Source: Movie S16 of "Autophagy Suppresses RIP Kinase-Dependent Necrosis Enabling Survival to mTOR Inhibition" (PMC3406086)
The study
The authors use human renal cell carcinoma (RCC) lines to ask what autophagy does in cells whose mTOR kinase is inhibited. They use CCI-779 (temsirolimus), an mTOR inhibitor, and chloroquine (CQ), which prevents lysosome acidification and so blocks degradation of autophagy products.

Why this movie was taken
It is one of 16 time-lapse movies of two VHL-mutant RCC lines, RCC4 and A498, each with or without re-expressed VHL, and each untreated, with CQ, with CCI-779 or with both. This one shows A498 without VHL in 40 µM CQ plus 40 µM CCI-779. It is a single greyscale transmitted-light field (Olympus IX71 inverted microscope) with no fluorescent marker. One image was taken every 10 min for 30 h; the file has 182 frames. No clock or scale bar is visible; the text at the top appears to be stage coordinates. The exact time of drug addition relative to the first frame is not stated.

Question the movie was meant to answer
How do A498 cells lacking VHL behave over time in CQ and CCI-779 together, in shape, attachment, number and survival, compared with the other conditions?

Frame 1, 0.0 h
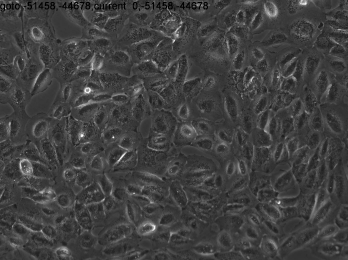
These A498 kidney cancer cells form an almost confluent epithelial sheet, well attached and apparently healthy. Most are flat and polygonal or spindle-shaped, with intact oval nuclei, visible nucleoli and thin, closely fitted margins, and only a few small areas of bare substrate remain. A few cells are rounded or retracted and refract strongly; they could be entering mitosis, weakly attached or dying, and one frame cannot tell which.

Because the cells lack VHL, they cannot target HIF-α for degradation, so hypoxia-response genes stay on. mTORC1 normally promotes protein synthesis and growth while restraining the ULK1 complex that starts autophagy. CCI-779 binds FKBP12 to inhibit mTORC1; at 40 µM, other work suggests it also inhibits mTOR directly. Releasing that brake should send more cytoplasm into autophagosomes, which fuse with lysosomes so that their contents can be recycled. Chloroquine accumulates in lysosomes and raises their pH, so the cargo would be taken in but not broken down. The experiment asks whether cells can do without that recycling when mTOR is off.

Many cells have granular cytoplasm around the nucleus, probably organelles and vesicles, but without a marker these cannot be called autophagosomes. Large vacuoles and widespread detachment are absent, so drug damage, if begun, is not yet obvious.

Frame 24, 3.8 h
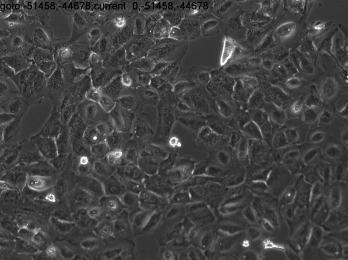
The sheet is starting to lose individual cells while most of it stays attached, and at least one cell still divides. A bright, rounded cell near the bottom at 0 h flattens by 1.2 h, and a straight cleft then separates two adjoining daughters that are still side by side at 3.8 h, so it was in mitosis rather than dying.

The losses begin early. One cell at upper right rounds by 2.0 h and breaks up into lobes and granular debris by 2.2–2.3 h; another at the bottom edge contracts at 1.3 h and dulls by 3.1 h. Collapse then becomes more frequent. Near the centre, a cell still attached at 3.1 h is a lobed ball beside a new gap at 3.3 h, and a very large, flat cell near the top, drawing in at 3.5 h, is a bright wedge beside bare substrate by 3.6–3.8 h.

Such abrupt collapse points to lost adhesion and actomyosin contraction. The lobes suggest blebbing, as in apoptosis, where caspase cleavage of ROCK1 powers contraction in other cells (PMC8087448), but nothing here reports caspase activity. Blocked lysosomes plus mTOR inhibition could be lowering the cells' tolerance, but obvious vacuoles are absent, and lobed bodies also appear in these hours in A498 cells given CQ alone, so these first losses are not specific to the combination.

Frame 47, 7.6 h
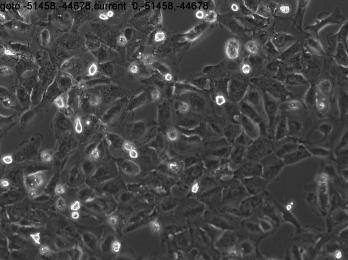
Death is now spreading through the sheet one scattered cell at a time, and the collapsed cells I can follow do not recover. The large wedge-shaped cell compacts by 4.5 h, a second body contracts against its flank by 5.1 h, both deform at 5.6–6.0 h, and by 7.0 h they are two dull, granular ovals. Just below, a cell still flat at 5.3 h is a lobed, refractile body by 5.6 h. The lobed body near the centre rounds up, then dims by 5.1 h and stays that way. Another cell retracts at 4.5 h, is a tight refractile ball by 5.1 h and fades by 6.3 h.

Shrinkage and blebbing followed by loss of refractility fits apoptosis progressing to secondary necrosis, as the membrane probably becomes leaky and the cytoplasm less dense.

Survivors still spread: neighbours largely fill the central gap, although a larger one opens at lower right. The growing toll fits failed lysosomal recycling with mTOR inhibited, but direct drug toxicity remains possible, since A498 cells in CQ alone show a similar scatter of refractile bodies by this time; large vacuoles are still not evident.

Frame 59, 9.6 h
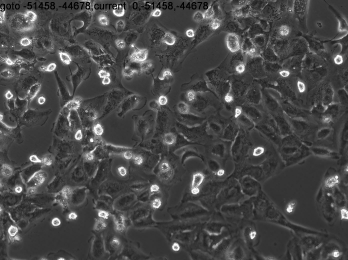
The sheet is now losing cells faster than survivors can cover the space, especially in its left half, where separate openings enlarge into broad bare areas and many more compact, refractile bodies appear. Individual collapse is abrupt. One spread cell at the left gap is still flat at 8.6 h, narrows to a bar by 9.0 h and is a bright teardrop by 9.3 h. Another near the top turns coarsely granular at 8.3 h and contracts to a ragged mass by 8.6–9.0 h.

This speed suggests that accumulated stress crosses a threshold, after which actomyosin contraction outpulls failing adhesions. Fading is slower: a teardrop cell already rounded at 7.6 h is still refractile at 9.6 h, so dying cells probably pass through these stages at different rates.

Survivors beside the gaps stretch into spindles, and the right half remains more cohesive. Lost neighbours may weaken the cells beside them, but uneven drug sensitivity could also explain the patchiness. The granularity might be swollen lysosomes or simply cytoplasm condensing.

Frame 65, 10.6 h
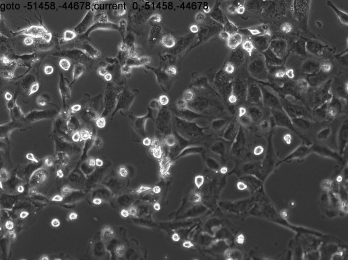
The weakened sheet is now tearing under its own tension as well as losing cells one by one. A strained bridge below the left-central gap thickens and brightens by 9.8 h, then gives way by 9.9 h. The two rounded bodies beside it apparently end up on the gap's right edge, as if dragged by recoil, and the opening greatly enlarges. Probably the remaining cells were carrying contractile load through too few junctions and adhesions. A granular cell at that torn edge collapses into a ragged strip only between 10.4 and 10.6 h, consistent with lost support harming neighbours, though drug injury alone could do this.

Collapse also reaches the more cohesive right half: one flat cell at 9.9 h is a bright wedge in a new hole by 10.1 h. At upper left, a shrinking mass leaves thin retraction fibres still anchored.

One refractile ball turns lobed at 10.4 h and fades by 10.6 h, suggesting that blebbing can pass quickly into membrane failure.

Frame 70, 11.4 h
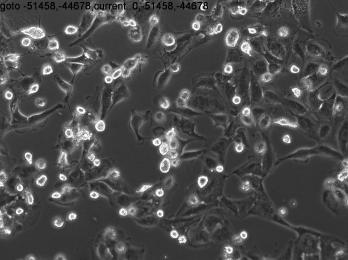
The sheet is now breaking into isolated islands as the last links between them contract. The tangle of cells bridging the upper-left gap gathers into a diagonal string of rounded bodies by 11.1 h. The neighbour it was joined to narrows to a spindle with thin tails by 11.3 h, probably because each contracting cell pulls on whatever it remains tethered to.

Collapse stays abrupt. A flat, granular cell beside the central gap is still spread at 11.1 h but has drawn into the adjoining refractile cluster by 11.3 h, when two cells in the right half also contract. The ragged strip at the torn edge rounds into a smooth ball by 10.9 h and stays refractile, so its membrane is probably still intact.

Losing neighbours is not immediately fatal: one cell freed at the gap's edge curls, then spreads again with a broad margin, and two granular cells remain flat. That weakens lost support as the sole trigger and leaves room for uneven drug sensitivity.

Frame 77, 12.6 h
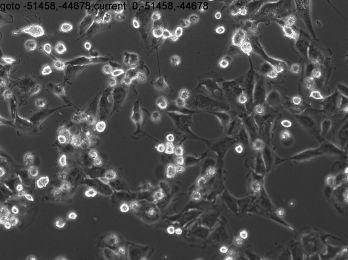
The surviving sheet is now pulled into a network of strained islands, while cells already rounded lose membrane integrity. Beside the central island, a small hole at 11.6 h grows with a smooth, concave edge, and the remaining link thins to a strand by 12.4–12.6 h. Such arcs usually reflect contractile actin pulling between anchored points. At lower right, another long bridge parts around 12.4 h. Just as abruptly, a broad cell at upper right is still flat at 12.3 h but has vacated its patch by 12.6 h.

Fading is not always slow: one refractile ball turns dull and granular between 11.4 and 11.6 h, and another between 12.3 and 12.4 h, fitting sudden membrane rupture, while an adjacent oval stays refractile. The cell that had respread at the gap narrows to a spindle, but it remains attached and tethered to a refractile cluster, so narrowing alone does not show that it is failing. Some central cells remain flat, without large vacuoles, leaving uneven drug sensitivity plausible.

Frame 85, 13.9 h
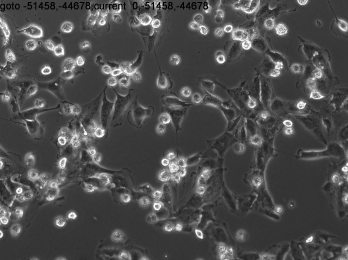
The central island is now coming apart as its narrowest links fail under tension. The strand closing the small hole is still continuous at 13.3 h but has parted by 13.4 h, so the hole merges with the large gap; the freed cell shortens to a wedge, still tied by a thread to the refractile cluster below at 13.6–13.8 h. The granular cell along the upper edge, broad and flat at 13.4 h, is a narrow band by 13.9 h, probably because load shifts to it or its own adhesions fail. The right-hand bridging cell retracts its tip into a blunt rod trailing a fine fibre by 13.8 h.

Rounding does not need a severed tether: a cell hanging on a long thread from the upper cluster draws up into a teardrop by 13.8–13.9 h while the thread holds. Death also continues independently of these tears: a refractile ball inside the island dulls between 12.9 and 13.1 h, consistent with membrane rupture.

The spindle at the left gap loses its tether by 13.4 h and then spreads into a flat cell by 13.6–13.9 h. It still has working adhesions and protrusive actin, so contraction can be reversible before a cell rounds up, and sensitivity does vary between cells.

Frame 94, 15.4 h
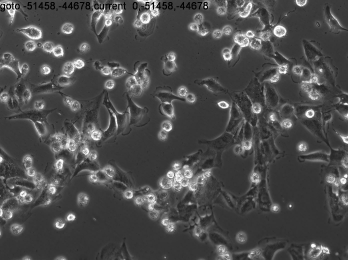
The surviving cells are now reorganising rather than simply being pulled apart, although individual death continues. The freed cell beside the left gap, which had respread by 13.9 h, moves back against its neighbours by 14.4–14.6 h and later holds a broad, scalloped margin toward bare substrate. Such margins suggest actin-driven protrusion, so some cells can still crawl, adhere and make contacts with mTOR inhibited and lysosomes blocked. The row they form remains under tension: a concave opening between two members lengthens by 15.4 h, and the large gap does not close.

Along the central island's upper edge, the cell that was a narrow band at 13.9 h collapses to a refractile body by 14.3 h, and still has not spread at 15.4 h. Its neighbour persists as a separate spindle reaching back toward the island, again arguing against lost support alone as the trigger.

A dull, rounded body drifts steadily over bare substrate, probably a dead cell that has lost anchorage. Residual autophagic flux or uneven drug exposure could explain the survivors, but nothing here measures either.

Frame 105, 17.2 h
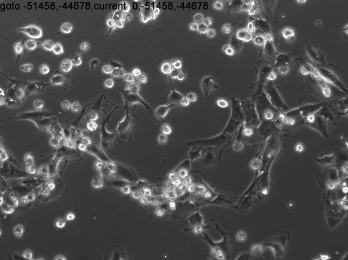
The survivors are still crawling and changing shape, but their contacts are being drawn into tethers while single cells continue to collapse. In the row beside the left gap, the long opening is crossed and broken into smaller holes at 15.7–16.1 h. The contacts then thin into strands, leaving two cells around one smooth hole by 17.2 h. The outer cell leaves the row around 16.2 h, moves toward the rounded cluster and extends a tail by 17.2 h. It therefore still has working actin and adhesions, and contacts are probably failing faster than protrusion can renew them.

Collapse often follows elongation. A cell hanging below a refractile ball is a rod at 16.2 h, narrows by 16.6 h and is rounded by 16.9–17.2 h, leaving a thread to its neighbour. The upper-left spindles are still extended at 16.2 h but clumped by 16.6 h. A smooth upper-right ball becomes lobed around 16.6 h, consistent with blebbing. The central island's gap widens as its margins narrow. Large vacuoles remain absent.

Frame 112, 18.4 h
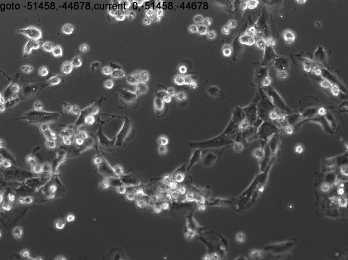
The survivors now alternate between pulling in and spreading, while links between the islands keep thinning. The cell beneath the left refractile cluster withdraws its tail by 17.4–17.6 h and is separate from the tethered pair by 17.9 h, with a broad margin. It extends a new tail by 18.2 h and has drawn it in at 18.4 h. One cell of the pair straightens into a taut bar by 18.1–18.2 h, then fans outward again. Such quick reversals suggest that these cells still have enough ATP to run actin assembly, myosin and adhesion turnover, despite both drugs.

Tension still wins at narrow links: the bridge from the left island toward the central one dwindles to a thread by 17.9 h.

Death continues too. A refractile ball beside the central island dulls by 17.6 h, consistent with membrane rupture. The tailed cell nearby is spread at 18.1 h, and at 18.2 h only a small, dark, flat remnant is left in its place, unmoved at 18.4 h. It probably collapsed within one interval without first becoming a refractile ball, either rupturing while attached or tearing away and leaving a piece stuck to the substrate.

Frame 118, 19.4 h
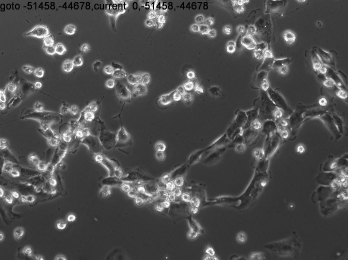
The strained network is now rearranging in sudden slips as single adhesions give way. The central island's long arm keeps its tip anchored on bare substrate until 19.1 h, then by 19.2 h lies along the link to the lower cluster, making one straight, taut cable. Probably the tip's adhesions let go and stored actomyosin tension swung the arm into line. The strand closing the hole between the tethered pair also breaks by about 19.2 h, leaving one cell pulled to a point by a fine thread from above.

Collapse remains fast: the arched cells below the lower cluster narrow to a refractile rod by 18.7 h, which separates by 19.2 h. A left-hand teardrop recoils into a ball between 19.1 and 19.2 h.

Even rounded bodies are being gathered: two clusters join by 18.7 h beside an elongated cell that probably still contracts. The lone lower-right spindle meanwhile broadens with a ragged margin, so spreading persists in some survivors.

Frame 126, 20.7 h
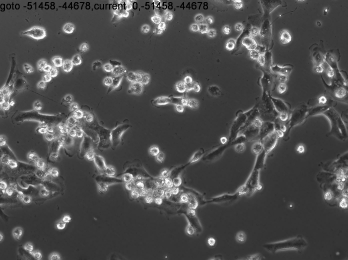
The remaining links are narrowing into cables, but some survivors spread again when a tether lets go. The cell pulled to a point beside the left island loses its upper thread around 19.9-20.1 h, flattens with a broad margin, and is a crescent by 20.7 h, still touching its neighbour. This suggests that tension, rather than lost ability to protrude, was holding it in. At the left edge another cell sends out a long, narrow process after 20.1 h.

Contraction prevails elsewhere. The broad cell in the central network's lower arm narrows to a taut strand around 19.9-20.1 h, still connected at 20.7 h, while the left island's lower link has parted by 20.6 h. The lower-right spindle contracts to a slim bar by 20.2 h, so its spreading was temporary.

Collapse continues at the upper margin: a tailed wedge becomes a refractile clump around 20.1 h. Refractile bodies also gather into a chain, perhaps by drifting and sticking. Active survivors still argue against uniform energy failure.

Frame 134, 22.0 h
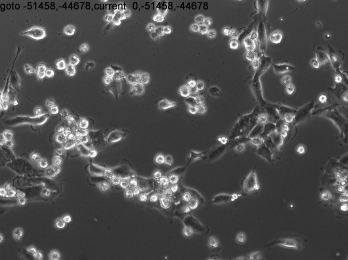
The network's largest loop now opens because its taut arm fails, yet freed cells keep protruding. The arm below the central island narrows by 21.4 h and has parted by 21.9 h: its upper part draws into a fan at the island's edge, while the corner cell remains as an isolated triangle with a fine tip. The cable to the lower cluster separates over the same period, so both adhesions and junctions were probably overloaded.

Spreading stays temporary in several cells. The crescent cell beside the left island broadens by 21.2 h, but is a ruffled oval by 21.5 h and a refractile teardrop by 22.0 h. The lower-right spindle fans out at 21.2–21.4 h, then draws in with a tail by 22.0 h, so contractility probably still exceeds adhesion, though early injury could look similar.

Not every refractile cluster is wholly dead: one extends a flat lobe, narrows it to a bar and fans it again. A broad granular cell also persists at lower left, keeping uneven sensitivity plausible.

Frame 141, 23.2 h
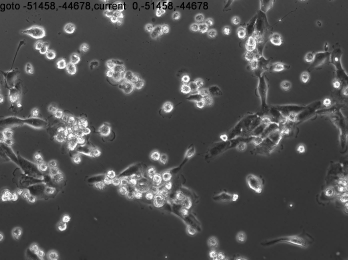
The remaining islands are losing their last links, and the cells released mostly draw in rather than spread widely. The bridge between the central network and the lower cluster parts around 22.2-22.4 h, and its cell draws back into a knob on a stalk. Beside the left cluster, a flat granular cell stays spread until 22.5 h but has pulled into the refractile mass by 22.9 h. Its detached neighbour shortens by 23.0 h and is a ball at 23.2 h, although a thin protruding margin still fringes it. This order suggests that losing a tether lets unopposed cortical contraction draw a cell in, although failing adhesion in both cells would look the same.

The isolated triangular cell rounds to an oval by 22.4 h, yet ruffles its margin again by 23.0 h. The broad granular cell at lower left also narrows into a strained, concave-edged band, so its resistance was only relative.

Protrusion is not abolished: a thin margin spreads from beneath the left cluster around 22.4-22.9 h, so some cells there are probably alive, and the lower-right spindle re-extends a long tail.

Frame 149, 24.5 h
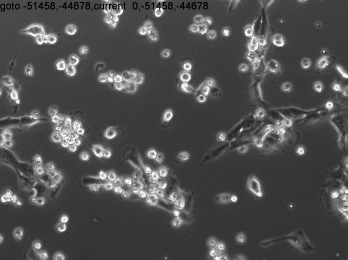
The remaining attached cells still lose links and collapse, but several rounded ones prove to be alive. The cell on the lower cluster's stalk rounds as its stalk thins to a barely visible thread by 24.4 h. At the right margin, two flat cells draw into a refractile ball and a rod between 23.4 and 24.0 h, the familiar rapid contraction.

The ball beside the left cluster keeps a thin, shifting margin throughout, so it still polymerises actin. A clustered cell to its upper right likewise pushes out a lobe at 23.4 h and withdraws it by 23.7 h. Firmer spreading occurs where a cell fans up from the lower cluster around 23.7–23.9 h, the lower-right spindle widens into a broad front with a tail, and a ruffled skirt extends beneath the central island by 24.4 h. Protrusion thus persists, probably without adhesions strong enough to restore the sheet. Refractile rounding alone therefore overestimates death.

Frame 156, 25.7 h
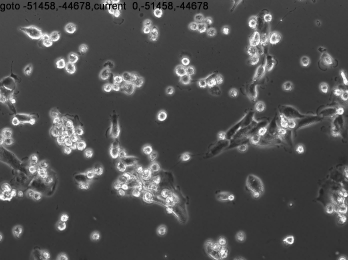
The attached cells are still pulling apart, but some refractile cells now clearly recover shape and spread. The ball beside the left cluster becomes a teardrop by 24.9 h and a spindle with a protruding front by 25.2 h, then lengthens further, so its actin, adhesion and polarity machinery still work. A rounded cell at upper right flattens into a broad margin by 24.7 h and stays flat. The isolated oval at lower right, the former triangular cell, also broadens with a ruffled edge.

Contraction nevertheless outweighs this. The lower cluster's left end breaks away by 24.7 h, its upward fan shrinks into the cluster by 25.5 h, and the left-edge bar shortens once its link fails, by 25.2 h. The lower-right spindle, after hours of respreading, collapses between 25.0 and 25.2 h. By 25.7 h the central island's taut upper border has split into a notch and its ruffled skirt is gone, consistent with tension overcoming weakening junctions and adhesions.

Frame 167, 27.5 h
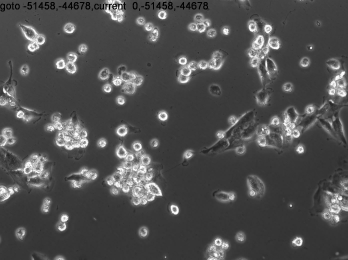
The surviving cells still cycle between spreading and contraction, and recovery from rounding again proves temporary in some. Above the lower cluster, the spindle that had regained its shape draws in with a ruffled margin at 26.0 h, stretches into a bar by 26.4 h, and then shortens to a refractile ball by 27.5 h. The cell beneath it flattens at 26.0-26.4 h, then pulls back to a teardrop by 27.2 h. Both probably still assemble actin, but their adhesions no longer hold against contraction.

Collapse is faster at the cluster's lower end: flat cells still extended at 26.5 h are a refractile wedge and a separate small body by 27.2 h. The central island briefly regains contact with the upper chain through an elongated cell at 26.9-27.2 h, but that cell has pulled back by 27.5 h.

Spreading continues elsewhere. Cells at the right margin lengthen into anchored spindles, and the shortened left-edge bar extends again, arguing against uniform energy failure even this late.

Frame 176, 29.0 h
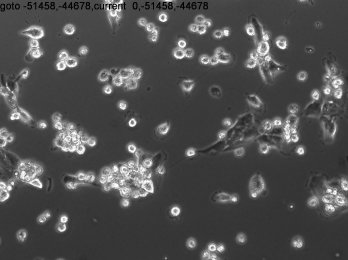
The survivors still protrude and re-form contacts, but their adhesions do not hold for long. The cell below the upper-right chain lengthens until it reaches the central island around 28.5 h. By 28.8 h it has pulled away from the chain and by 29.0 h it is an oval trailing a fine thread, probably because its rear adhesions gave way first. The cells at the right margin shorten, and their link to the central network is gone by about 28.8 h, so their anchorage was also temporary. Beneath a left-hand cluster, a thin ruffled skirt withdraws mostly between 28.2 and 28.5 h.

A flat crescent stays on bare substrate from 27.8 h after the neighbouring cluster's edge draws in, probably a strip of lamella torn off by contraction because its adhesions outlasted the cell's hold on it.

Some rounded cells remain alive: a lone ball flattens by 27.8 h and is a ruffled teardrop at 29.0 h, and a cell apparently released from a bead-like chain spreads while tethered. These contacts and spreads are too few to rebuild the sheet.

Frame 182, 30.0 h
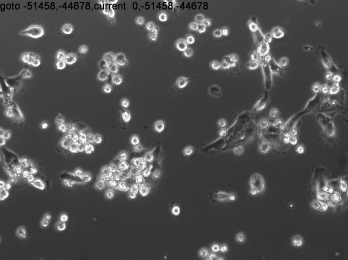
The survivors end the movie still making and losing contacts, with no rebuilding of the sheet. Two earlier links come back. The oval cell below the upper-right chain elongates again and meets the chain's descending arm around 29.5-29.7 h, while a right-margin cell sends a process toward the central network from 29.2 h, touches it by about 29.5 h and forms a thick cable by 30.0 h. Both probably still have polarised actin and usable adhesions.

Elsewhere contraction wins. The ruffled teardrop near the centre is a ball by about 29.3 h, the tethered spreading cell rounds by 29.7 h but keeps a thin, shifting margin, and the central island's long arm draws back from the ball at its tip after 29.8 h. A small ball at left shrinks and brightens between 29.8 and 30.0 h, consistent with apoptotic condensation.

Over 30 h, a nearly confluent sheet has become a few strained islands among rounded cells, some still alive, with over half of the substrate bare. In the companion movies, A498 cells given either drug alone remain a nearly continuous sheet at 30 h, so this loss needs the combination; whether blocked autophagy is the cause still needs a flux marker, and survival a death marker.

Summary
A498 cells without VHL keep HIF signalling on. CCI-779 should release the mTORC1 brake on autophagy while CQ blocks lysosomal degradation, so cargo should accumulate unrecycled; the movie cannot show this directly. At 0 h the cells formed a nearly confluent, well-attached sheet, and one finished dividing by about 1.5 h. Scattered cells collapsed from 1.3–2.3 h and more often from 3.3 h, but bare substrate only rose from about 4% to 8% by 8 h. Loss then outpaced spreading, fastest at first in the left half. Flat cells typically contracted within 10–30 min, some blebbed, and some later lost refractility, consistent with apoptosis and then membrane rupture. At 9.9 h a strained bridge tore, and by 11.4–18.4 h actomyosin tension had probably drawn the survivors into islands joined by thinning cables, with about 40% of the field bare by 18 h. From 18.4 to 30 h, links mostly failed, although some re-formed. Survivors alternated between protruding and contracting, and several rounded cells respread, so their actin machinery still worked. At 30 h a few attached islands remained among clustered rounded cells, with no recovery of the sheet.

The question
The movie answers much of this. Under both drugs, these cells shrink from flat polygons to spindles, wedges and balls, lose attachment progressively, and leave about 55% of the substrate bare; the 0, 11.4, 18.4 and 30.0 h frames show this best. Attached cells clearly become fewer, but clustering and drifting prevent a reliable count. Survival is less clear: blebbing and fading suggest much death, yet respreading around 25 h shows that rounding is not proof of it. The companion A498 movies supply the comparison. Untreated cells and cells in CCI-779 alone close their gaps and stay confluent (about 0.1% bare at 30 h). Cells in CQ alone show a similar early scatter of rounded bodies and many refractile cells by 30 h, but their sheet holds (about 1% bare). The collapse therefore needs both drugs. VHL-expressing A498 cells in both drugs also lose their sheet, somewhat later (20% bare at about 14 h rather than 11 h; about 52% at 30 h), so the response does not require VHL loss; with one field per condition the delay may be chance. None of this separates blocked autophagy from other joint toxicity, or times the response from drug addition.

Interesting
First, rounding is reversible in some cells. A ball beside the left cluster became a protruding spindle by 25.2 h, though it rounded again by 27.5 h, so adhesion may fail before viability. I am confident of the respreading, less so of the order. Membrane-permeability and caspase dyes, followed by drug washout, would test it.

Second, tension seems to shape the loss. Bridges narrow, snap and recoil; some released cells spread again (13.9 and 20.7 h), others draw in (23.2 h), and one rounded while its tether held (13.9 h). I am fairly sure of tension, but unsure whether it promotes death. Low-dose blebbistatin or ROCK inhibition, or laser-cutting a bridge, with a death dye, could tell.

Third, rounded cells gather into compact clusters by 30 h. VHL loss lowers E-cadherin in other RCC work (PMC9953937), yet VHL-expressing cells also end in clusters, so clustering does not depend on VHL loss. What holds them is open: residual junctions, integrins or sticky debris. Clustering is clear; its cause is a guess. Cadherin and fibronectin staining, calcium chelation and DNase would help.

